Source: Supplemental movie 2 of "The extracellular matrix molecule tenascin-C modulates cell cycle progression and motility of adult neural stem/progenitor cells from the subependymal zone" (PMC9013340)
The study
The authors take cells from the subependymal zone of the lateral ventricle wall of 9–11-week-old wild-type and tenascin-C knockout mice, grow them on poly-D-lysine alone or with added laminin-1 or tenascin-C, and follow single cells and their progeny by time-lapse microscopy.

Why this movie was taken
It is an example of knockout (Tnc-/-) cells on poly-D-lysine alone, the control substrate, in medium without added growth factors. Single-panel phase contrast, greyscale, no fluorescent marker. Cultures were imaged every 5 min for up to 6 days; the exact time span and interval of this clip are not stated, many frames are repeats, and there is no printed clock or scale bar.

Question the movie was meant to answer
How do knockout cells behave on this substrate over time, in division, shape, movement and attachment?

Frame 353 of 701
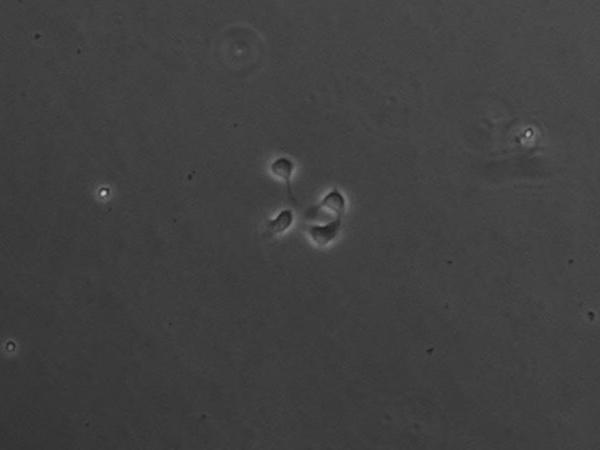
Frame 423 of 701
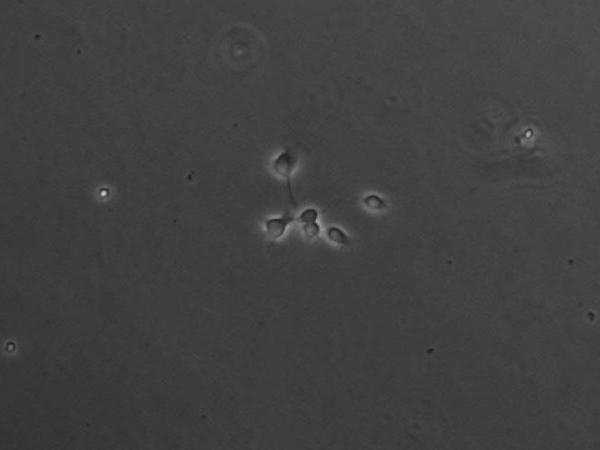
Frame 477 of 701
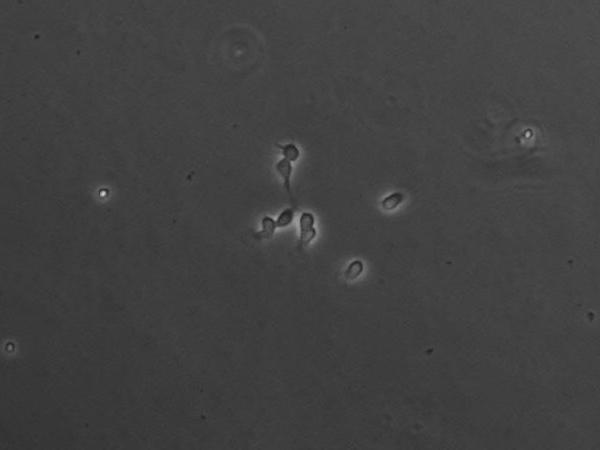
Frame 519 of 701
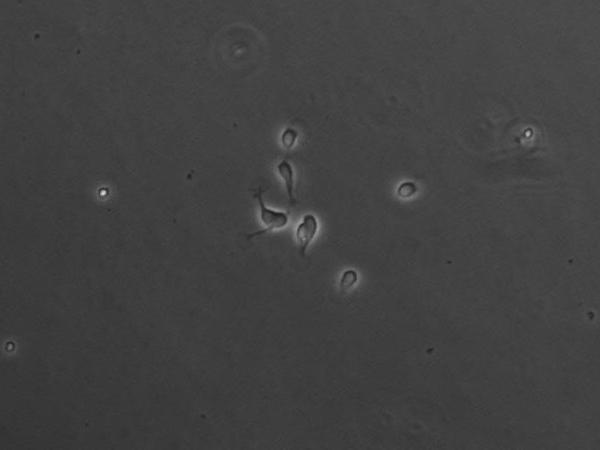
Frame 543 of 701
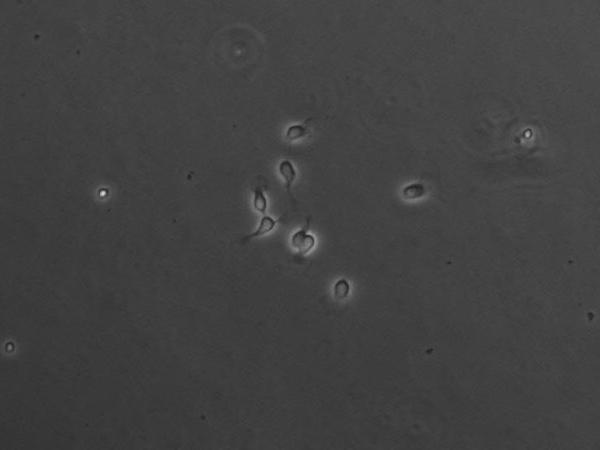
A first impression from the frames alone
A process tip keeps returning to one fixed spot across a mitosis. Seen: from frame 341 the upper cell's tail ends just above the former four-cell junction. In the sampled frames its end stays within about a body width of that spot. After the mother divides (about 435), the inner daughter's process ends there again at 441-543. At 611, after that process had faded to a thread, a regrown one points to about the same place. Meanwhile the neighbouring cells change contacts and leave. The notes describe retracing as a direction; the fixed end point is additional. Inference: a local adhesive patch, such as secreted matrix, a membrane remnant or a retraction-fibre root, may survive mitosis and act as a landmark. Positions were judged by eye from contact sheets.

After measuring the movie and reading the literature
Daughter cells regrow processes along the mother's tracks
When these cultured brain stem cells round up to divide, a daughter can quickly push its arm back out along the line where the mother's arm lay (5 of 7 hand-picked arms measured in two movies matched in place), which fits the known habit of dividing cells to respread along thin fibres left stuck to the dish.

Not testable here: no label, no cut fibre, and no score of every mitosis, so cause and frequency stay open.

The upper cell of this knockout clone does keep a process pointing at one place through its own division. With the field free of drift, the tip's median position is (295.6, 206.1) px before mitosis and (293.9, 205.9) after it, with a typical scatter of 3-4 px, and it is within about 5 px of this at frames 573-621. The reader saw something real, in one process.

What it means is plainer than a landmark at the former four-cell junction. First, the line is retraced, not only its end (r=0.88 in place). Second, the old process fades to a faint line at 429-431 while the mother rounds, is barely detectable at 433, and is refilled from the base by 435-439. Third, the later 'regrowth' near 605 is the thickening of a thread that had been there all along. Fourth, the spot is not special: another process in the clone is about as steady, and at the preceding pair of divisions all four processes have a counterpart afterwards, one on each daughter.

The end point is also less fixed than it looks. Halos of neighbouring cells hide everything below about y=208 for long stretches, and the process sometimes runs on to touch a neighbour.

Across M2 and M3, 5 of 7 hand-picked processes match in place, while two came back about 8 px displaced. For the straighter ones the test is weak, because distant shifts also score 0.67-0.87. The strictest case is a long curved process on laminin, gone by frame 486 and back on the same curve by 492-494, r=0.86 against at most 0.38 when shifted. One wild-type clone on PDL (M1) looks similar by eye. M4 could not be judged.

The likeliest cause, by inference, is that the rounding cell stays tied to the dish by thin retraction fibres and a daughter respreads along them, as established in other cells (PMC7614879). No fibre is seen in the fully rounded cell, and a matrix or membrane track would look alike in phase contrast. A point-like patch and neighbour attraction fit worse.

The source paper passages read do not describe it, and the figures opened show pedigrees, shapes and cell-body tracks. I found no report for adult subependymal progenitors, so this is a new example of a known behaviour, of modest interest.

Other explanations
1. Matrix or membrane track left on the plastic, with the fibre itself broken; about 0.12. For: no visible fibre at full rounding in M3, weak signal at M2 433. Against: faint line at M2 429-431. Phase contrast cannot separate this from a fibre too thin to see.
2. Special adhesive patch at the former four-cell junction acting as a point landmark; about 0.04. For: tip median stable within 2-5 px over 280 frames. Against: processes elsewhere in the clone are equally steady or recovered, and the line is retraced from its base.
3. Attraction to the nearest neighbour cell; about 0.04 as main cause, though it adds extra extension. For: contacts at about 427, 437, 481. Against: the tip stays near (295, 203) at 541-571 after neighbours have moved off, and M3 retraces a curve that does not aim at a neighbour.
4. Artefact. Drift is excluded. Adjacent retained frames always differ, but by about noise level, so near-repeats are not excluded; they could inflate frame counts, not create retracing. Halo cut-off makes the tip look more fixed than it is, but cannot produce the retraced path.

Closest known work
Nearest: PMC7614879 (opened). In MCF10A cells, and citing earlier work, retraction fibres and adhesions that persist in mitosis are a physical memory of interphase shape, and daughters respread along them to re-occupy the mother's footprint. Same: retraction, thin remnant, fast re-extension into the old outline. Differs, and all that is left as new: adult subependymal progenitors, and single long processes (one curved) rather than a whole footprint.
PMC7619237 (opened): 'isomorphic' divisions keep interphase shape through mitosis in endothelial and neural crest cells; mouse neural progenitors were used on micropatterns. Differs: shape kept without rounding, whereas here cells round and then retrace.
PMC9106588 (abstract only): focal-adhesion disassembly at mitotic entry is needed for rounding and retraction-fibre formation; mechanism only.
PMC7521479 (abstract only): adhesions and retraction fibres as memory for spindle orientation; not process regrowth.
Searches on neural process retention and mitotic adhesion or shape showed no report in adult subependymal progenitors; they match titles and abstracts of open papers only.

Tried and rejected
The first tip tracker strayed into neighbour halos (90th percentile 20-24 px for the post-mitotic runs); a stricter one replaced it and still has outliers. The 'during mitosis' correlations in a check are not used: the M3 bottom window includes frame 484, before full retraction, and for the second-round processes they lie within or near the shifted range (0.54 vs 0.53, 0.70 vs 0.76, 0.61 vs 0.75, 0.60 vs 0.73). M3 left and M2 lower-left are counted as misses. The idea that the 605-611 process re-found a lost spot was rejected, because the thread was present throughout. Main and M1 were decoded at every second frame, so in-between frames were not measured; the file-frame interval in minutes is unknown.

